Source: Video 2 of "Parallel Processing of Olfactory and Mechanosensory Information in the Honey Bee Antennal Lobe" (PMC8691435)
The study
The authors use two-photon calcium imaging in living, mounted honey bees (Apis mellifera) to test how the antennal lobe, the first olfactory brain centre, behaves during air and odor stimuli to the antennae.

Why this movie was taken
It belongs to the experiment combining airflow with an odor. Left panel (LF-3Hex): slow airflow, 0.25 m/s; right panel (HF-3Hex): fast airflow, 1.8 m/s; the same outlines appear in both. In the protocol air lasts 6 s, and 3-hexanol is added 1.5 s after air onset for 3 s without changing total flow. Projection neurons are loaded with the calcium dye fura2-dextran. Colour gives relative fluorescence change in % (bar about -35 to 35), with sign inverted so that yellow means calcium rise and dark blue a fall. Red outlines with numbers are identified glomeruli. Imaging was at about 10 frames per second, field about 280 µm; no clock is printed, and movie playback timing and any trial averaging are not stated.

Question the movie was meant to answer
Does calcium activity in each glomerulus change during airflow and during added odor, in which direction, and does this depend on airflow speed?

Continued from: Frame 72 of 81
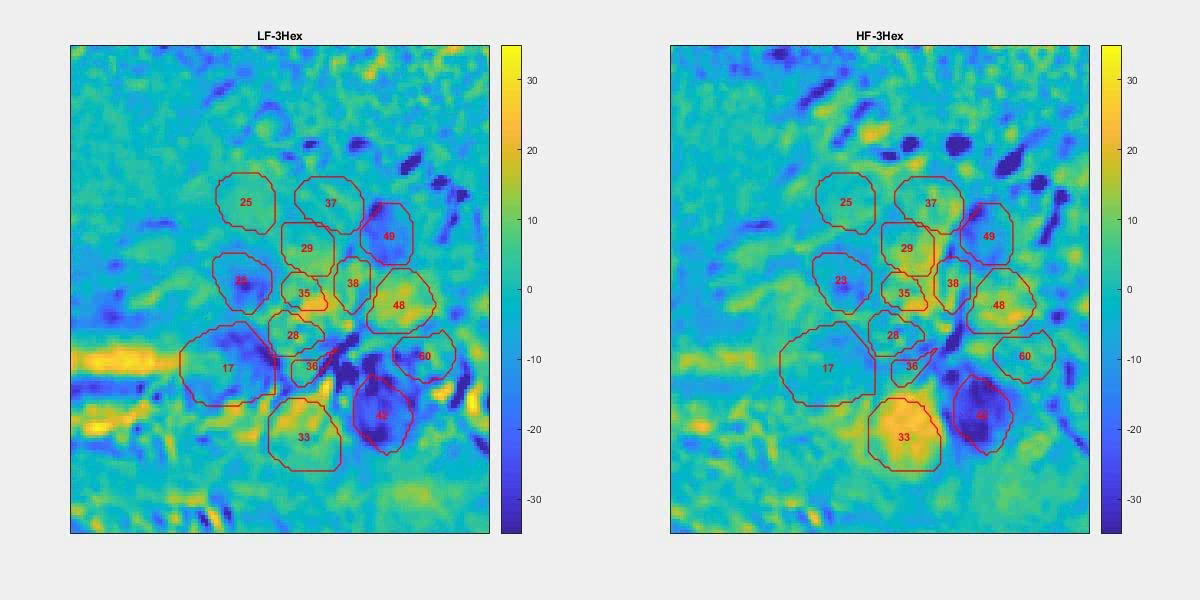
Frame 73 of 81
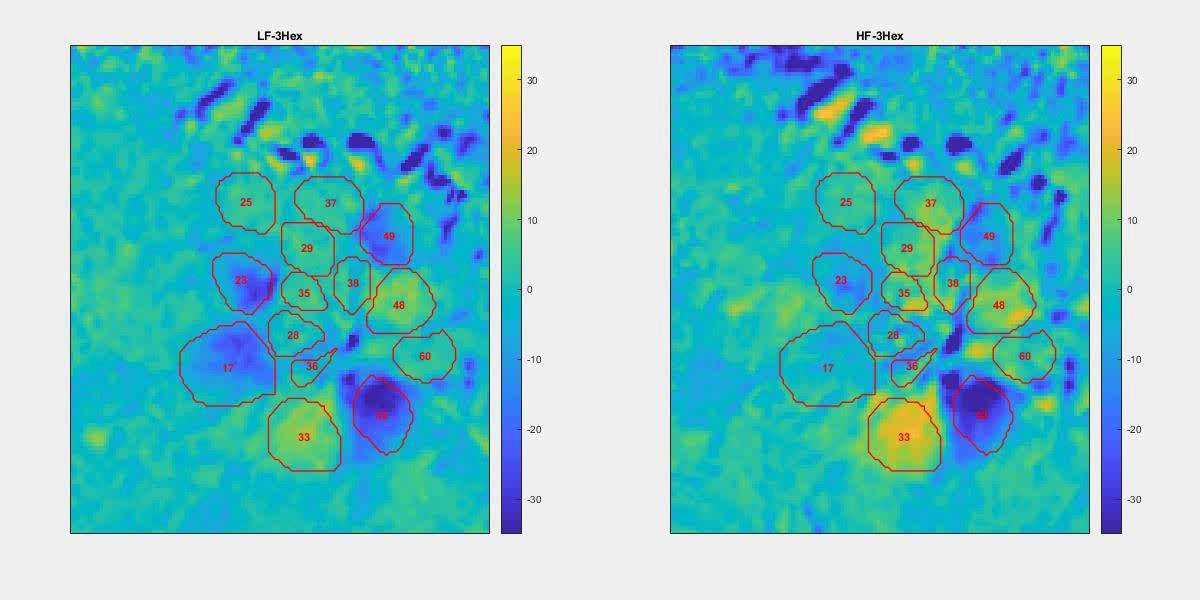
The projection neurons' air pattern re-emerges largely intact once the jolt passes, showing that air offset has barely begun to release the lobe. With slow air, the streaks through 17, 42 and 33 vanish within one frame and 60 returns to near baseline; so brief a disturbance supports tissue movement over a calcium response.

With slow air, 33 is again evenly raised at about 10%, 48 is similar, 17 is low throughout most of its area, and 23, 49 and 42 remain suppressed. With fast air, 33 has slipped from about 19% to 16%, which may be the first sign of release, though the jolt makes one frame hard to trust; 42 stays deeply low, while 17 is only slightly below baseline. Persistence after the air labels disappear probably combines residual flow, lingering network activity and slow calcium clearance, which this signal cannot separate.

Paired high and low patches sharpen around the upper rim of the lobe at both speeds, so the brain is probably still slightly displaced. The extra darkening at the edges of 23 and 42 with slow air may therefore be partly movement.

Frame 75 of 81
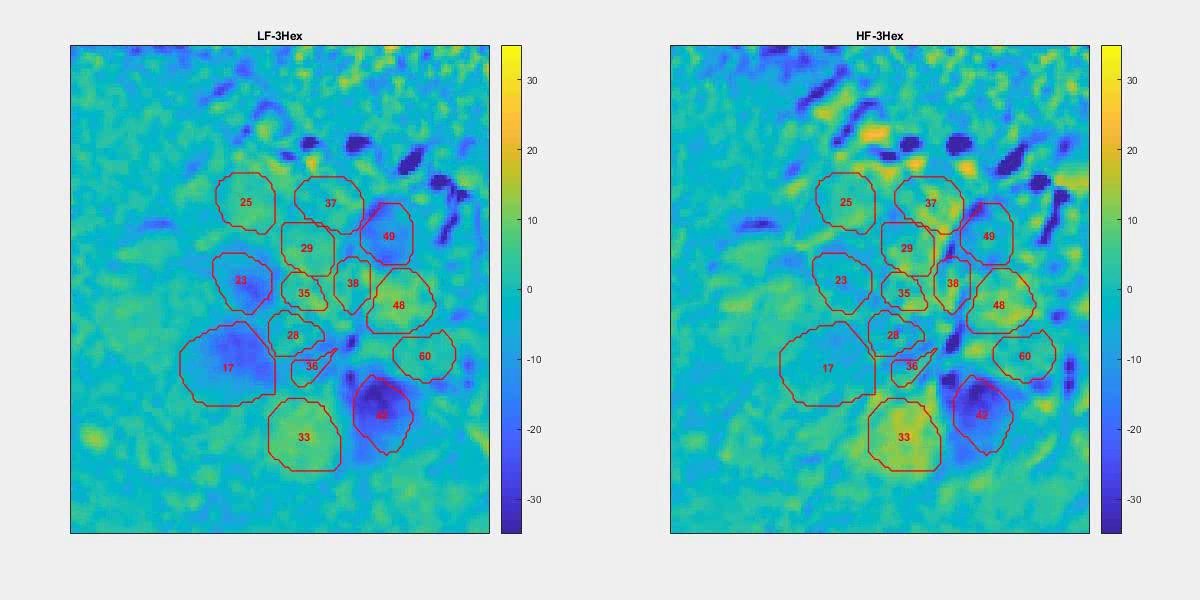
The lobe is now letting go of its air pattern, most clearly after fast air. There, calcium in the projection neurons of 33 falls over two frames from about 16% to 11%, 48 weakens slightly, and 23 returns most of the way to baseline. Glomerulus 42 lightens from about -30% to -22%, from its outer part inward, keeping a deep core near 36. Excited and suppressed glomeruli relaxing together fits loss of antennal drive and argues against a uniform baseline drift. The fall in 33 probably reflects calcium clearance as firing drops, whereas recovery in 23 and 42 requires spontaneous firing to resume as inhibition lifts.

After slow air, 33 slips from about 9% to 6%, 23 eases, and 42 and 48 barely change, so release is subtler in absolute size, partly because there was less excitation to lose. Glomerulus 17 stays near -13%, which suggests lasting inhibition or baseline drift.

Some of the edge changes in 23 and 42 may be the brain settling back, but 33 dims throughout.

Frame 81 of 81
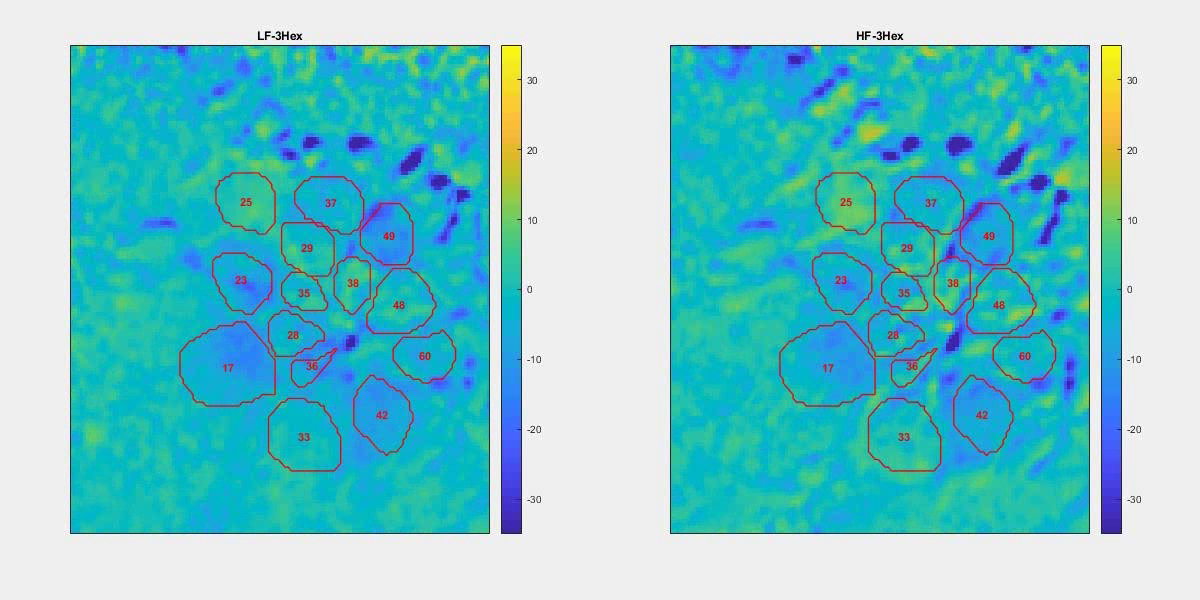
Projection neurons are losing both halves of the air response, and at both speeds most glomeruli approach rest. After fast air, calcium in 33 falls steadily from about 11% to within a few percent of zero, and 48 and 37 fade too. After slow air, 33 and 48 drop from about 6-7% to baseline, 33 slightly earlier. Glomerulus 33 passes half its fall at the same time at both speeds, so release from air, unlike odor clearance, does not wait on slow transport. Glomerulus 42 recovers to about -8% at both speeds, quickly at first and then more slowly, as expected if spontaneous firing resumes while calcium gradually re-equilibrates.

Glomerulus 17 lightens after slow air, to roughly -8%, which favors slowly lifting suppression over pure drift. After fast air it sinks to about -7% while 25 rises to about 6%. Both changes recur in the air-only movie, so they are probably off effects of fast air, neural or mechanical, unrelated to odor.

Glomeruli 23 and 49 remain mildly low; after fast air they had nearly recovered and then dipped again. In this movie, then, air excites some glomeruli and suppresses others, speed scales and times the excitation, and 3-hexanol adds 28 and 36 while damping several neighbors.

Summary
Projection neurons carry the antennal lobe's output, and their calcium reflects the balance between antennal drive and local inhibition in each glomerulus. Treating frames as about 0.1 s each (the label durations match the protocol), projection neurons rested until air began at frame 10. By frame 15, fast air excited 33 and suppressed 42, 23 and 49. By frame 20, 33 reached about 15% and 48 about 12%. Slow air suppressed 23, 49 and 42 too, but lifted 33 only later, to nearly 10% by frame 28. 3-hexanol then recruited 28 and 36 to about 20%, from frame 29 in fast air and 32 in slow air. While it lasted, 48, 29 and, with fast air, 37 and 35 lost excitation, and 23 and 49 sank further, most clearly in slow air. The odor response faded around frames 59-62 in fast air and 63-70 in slow air. The air label ended after frame 70. A brief jolt at frame 72 was probably movement. The air pattern outlasted its stimulus, was clearly relaxing by frame 75 and was mostly gone by frame 81, although 42, 49 and 17 stayed mildly low.

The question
The movie answers largely yes for this preparation. Calcium clearly changes during air alone, with a sign that usually depends on the glomerulus: frame 20 shows 33 and 48 rising while 42, 23 and 49 fall, though 37 rises with fast air and dips with slow. Odor adds strong rises in 28 and 36 without erasing that map (frames 34 and 54), and comparison with the study's air-only movie shows that it also suppresses several other glomeruli. Speed matters unevenly. Fast air gives larger, earlier excitation of 33, whereas suppression is similar here at both speeds (in the air-only movie 42 goes deeper with fast air); odor responses reach similar height but start and end later in slow air. Return toward baseline by frame 81 supports stimulus dependence. One displayed map per condition, without statistics or confirmed averaging, cannot establish generality or the cells responsible. Movement also obscures some edges, mainly in fast air during the odor.

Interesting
First, odor appears to damp the air map. At frames 48-57 in fast air, 29 is near 4% and 37 near 2%, against 15% and 10% with air alone, and 29 rebounds as the odor clears. Odor-recruited local interneurons are the likely cause; movement in the fast-air panel is the main rival, but slow air shows the effect in 48, 29, 23 and 49. Confidence is moderate. Interleaved air-only and odor trials, with GABA receptor blockers, would test it.

Second, glomerulus 17 sinks to about -12% in slow air with odor (frame 54), against -6% with slow air alone and about -4% in fast air with or without odor. It starts falling before the odor response and does not recover promptly after it, so slow flow, lasting odor-evoked inhibition and drift may all contribute. Confidence is low. Repeated, randomized trials with longer recovery would help.

Third, glomerulus 25 rises to about 6% after fast air ends, and does so in the air-only movie too, so it follows air and not odor. It could be a rebound like the offset responses described for antennal lobe neurons in work on wind stimuli (PMC13596557, preprint), or residual brain displacement. Confidence is moderate that it recurs, low on cause. Longer recordings after air offset, with motion correction, would separate these.

